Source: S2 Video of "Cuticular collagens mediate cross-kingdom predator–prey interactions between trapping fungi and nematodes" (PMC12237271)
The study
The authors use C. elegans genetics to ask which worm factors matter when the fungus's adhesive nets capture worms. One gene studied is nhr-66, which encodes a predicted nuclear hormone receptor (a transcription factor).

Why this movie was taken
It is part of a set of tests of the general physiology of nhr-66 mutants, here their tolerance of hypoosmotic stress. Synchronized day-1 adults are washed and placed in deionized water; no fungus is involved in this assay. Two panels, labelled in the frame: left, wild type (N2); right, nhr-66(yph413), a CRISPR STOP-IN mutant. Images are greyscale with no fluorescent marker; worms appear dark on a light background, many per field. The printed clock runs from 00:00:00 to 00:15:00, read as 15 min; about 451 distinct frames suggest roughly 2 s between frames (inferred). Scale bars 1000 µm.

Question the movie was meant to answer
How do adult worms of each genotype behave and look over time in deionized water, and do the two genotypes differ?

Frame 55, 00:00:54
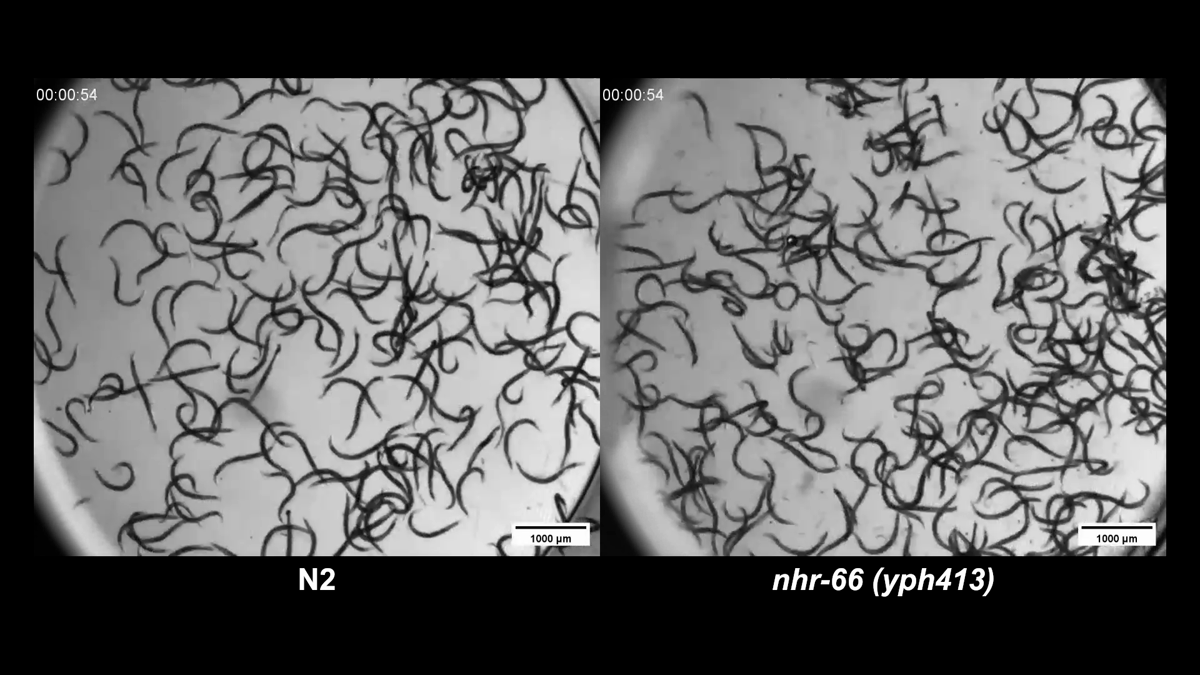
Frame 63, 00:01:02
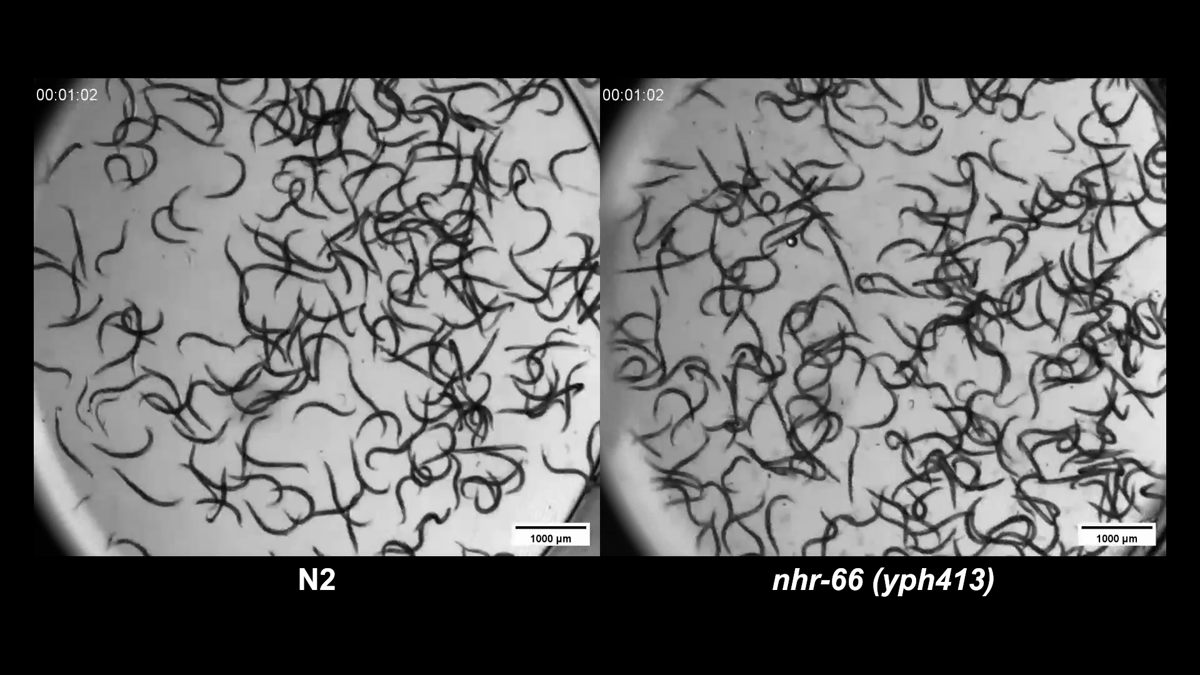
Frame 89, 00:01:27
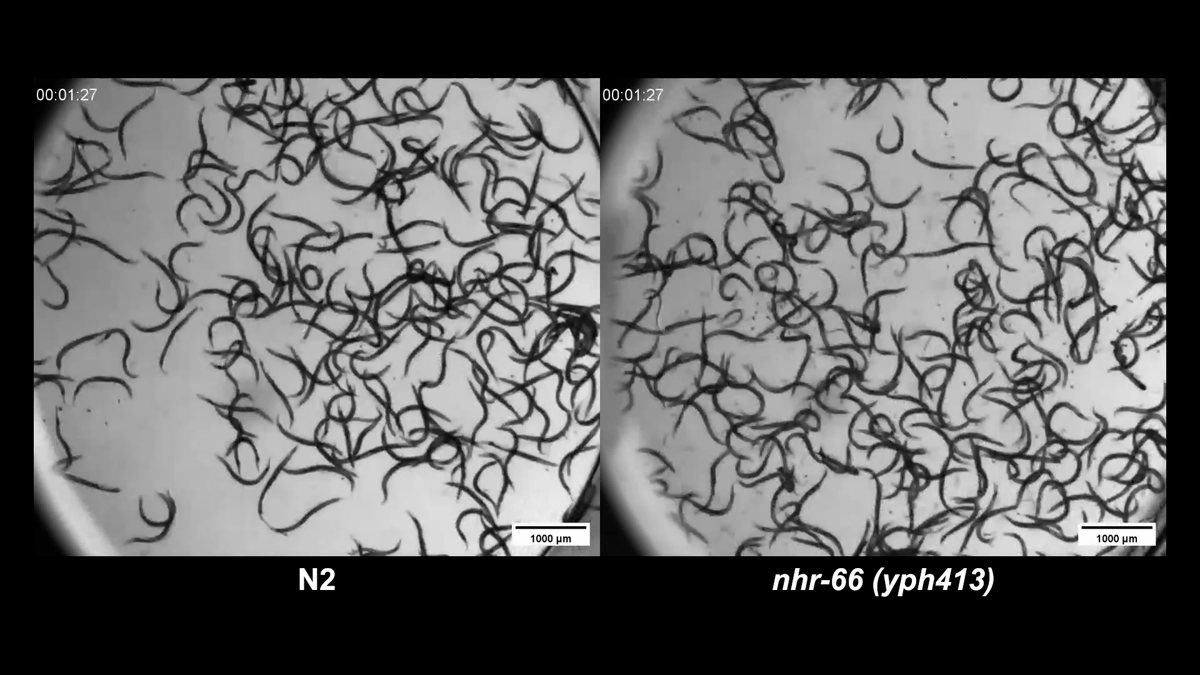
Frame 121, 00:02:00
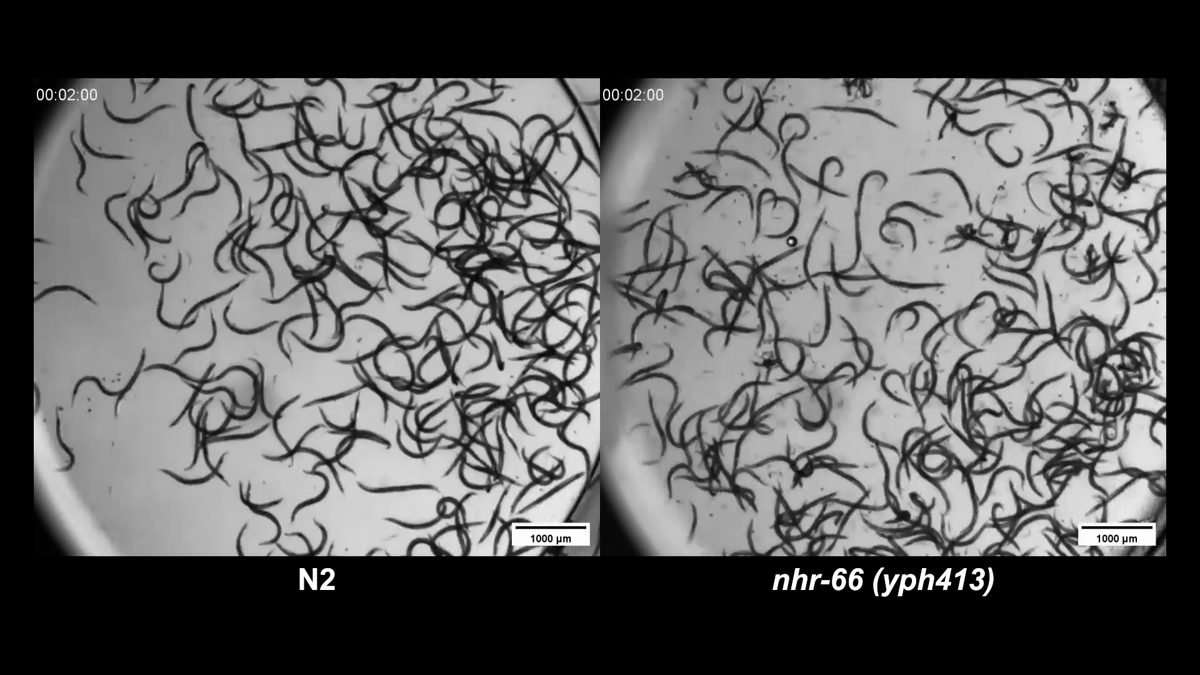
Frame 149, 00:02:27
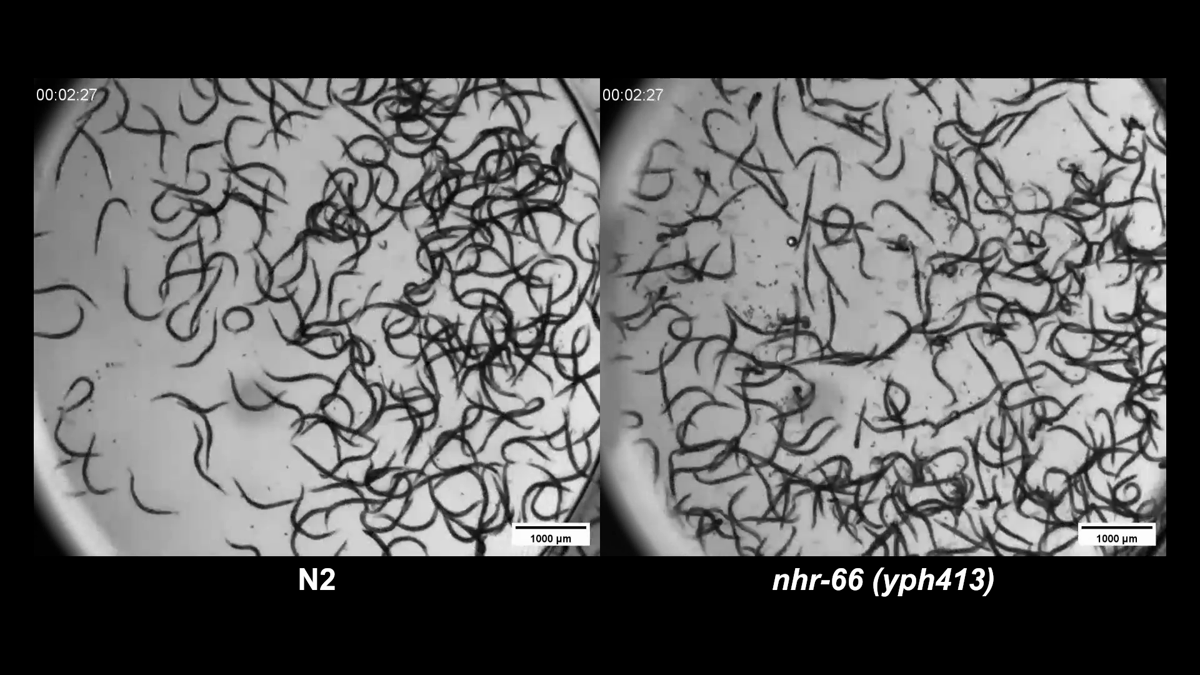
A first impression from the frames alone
A rigid phase precedes sudden collapse, lasting from under a minute to over three minutes, without measurable widening. Frames: the edge mutant holds its line from about 00:54 to 04:21 and is folded at 04:24; the mid-dish mutant is straight from about 01:11 to 01:58 and folded at 02:00; a wild-type worm is straight from about 03:49 to 06:37 and collapsed at 06:39. The edge mutant stays near 65 µm wide. Established: the cuticle is stiff and worms normally hold internal turgor. Inference: rising pressure is carried as wall tension until a weak point fails within one frame interval, so stiffness warns of rupture better than bloating does.

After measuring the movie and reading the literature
Worms go stiff in water before bursting
In pure water three worms lay straight and still for one to three and a half minutes at unchanged width, then crumpled within about two seconds; this stiff-then-burst sequence was already in print for another C. elegans mutant.

What could not be tested comes first. The movie measures neither pressure nor stiffness, no worm was returned to isotonic buffer, and nothing here shows that stiffness predicts bursting better than bloating does.

When a nematode is placed in pure water, water enters by osmosis and the body behaves like a pressurised tube. The first reader saw worms lie straight and still, then suddenly crumple without widening. All 3 of 3 named worms do this. The edge mutant lies in one place from about 00:50 to 04:21 and is folded at 04:24. The mid-dish mutant holds its line for about a minute and is a crumple with eggs or debris after 02:00. The wild-type worm straightens in view and collapses at 06:39.

Width could be followed in two of them: drift is -1% and +2%, and the same measurement detects artificial widening of 5 to 20%. No body segment bulged. Against this, apparent length rose by about 4-5% and integrated darkness by 3-5%. Tip straightening or focus may explain the length, but swelling along the body is not excluded. Worms had also been washed in water before filming, so earlier swelling is unseen.

I then followed six other crumples backward. Only two could be tied to one worm: one was nearly straight though shifting, and one was curved with a dark mid-body bulge for about a minute. So 4 of 5 classifiable ruptures followed a straight or nearly straight phase, a sample too small and selected to give a rate. Population straightness did not rise steadily in the mutant. Of stationary straight tracks, 1 of 46 in wild type and 2 of 25 in the mutant visibly ended in collapse, a lower bound. Fig 5C puts wild-type rupture near 3% at 15 min.

Turgor is the best explanation, by inference. Prior death is unlikely, because an unpressurised carcass should not lose its length in two seconds; muscle paralysis could contribute.

The source paper plots rupture (Fig 5C) and blames a weakened cuticle, but the passages read do not mention a rigid phase. It is still already known: the fmo-4 study describes worms in distilled water as immobile, stiff and rod-like before violent evisceration, scores those states, and invokes turgor. What remains here is straight-phase timing in three worms and a width bound in two. S1 Video is a trapping assay and cannot test it.

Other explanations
1. Dead or wash-injured worms that happened to be straight (about 5%). For: two washes and a spin; no recovery test. Against: the wild-type worm straightened while in view, and 3 of 3 named worms lost their length abruptly, which an unpressurised carcass should not do.
2. Identity artefact: the straight worm left and a crumple drifted in (about 2%). For: crowded field; two other crumples, (935,105) and (148,300), did drift in. Against: the edge and wild-type crumples appear on the same spot in the next frame, with no straight worm leaving.
3. Muscle paralysis or hypercontraction instead of turgor (about 5%). For: unc-29, a muscle receptor mutant, has the same phenotype. Against: no shortening or thickening in 2 worms. It could contribute.
4. Hidden swelling, a modifier of the main explanation and not excluded: before the straight phase, axial (apparent length +4-5%), or local (1 bulged mutant). Population width does not rise (N2 4.11 to 3.80 px, mutant 3.97 to 3.89), but motion blur inflates early width.

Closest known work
PMC4874355 (opened; Hirani et al. 2016, fmo-4). Same: adults in distilled water stop thrashing, become immobile, then rod-like, then explode; scored as four states at 5, 20 and 40 min; likened to unc-29 (Lewis 1980); blamed on high internal turgor. Different: other gene, 5-7 day adults, coarse times, and worms are said to swell; I found no per-worm straight-phase duration or width in the passages read. Left as new: straight-phase durations in 3 worms and a width bound in 2. That paper cites Huang 2005 for gradual swelling and reduced mobility in water (not opened). PMC12237271 (source, opened): rupture rates only. PMC10978802 (search summary only): internal pressure and worm mechanics, not rupture.

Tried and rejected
Automatic detection of rupture onsets gave 17 candidates, many of them clock digits, bent living worms or crossings; six candidates followed backward gave only two classifiable, so no rate of 'ruptures preceded by straightening' is claimed. Population straightness: median chord/length in isolated N2 rose from 0.72 to 0.86, but showed no steady rise in the mutant (0.81, 0.70, 0.87, 0.89, 0.84, 0.81), and strictly straight worms stayed at 0-8%; this does not support straightening as a general mutant precursor. The coarse 0.25-px width fit was replaced by a 0.1-px fit without crossings. The a check length measure was contaminated by neighbouring worms and rechecked with clean tips.

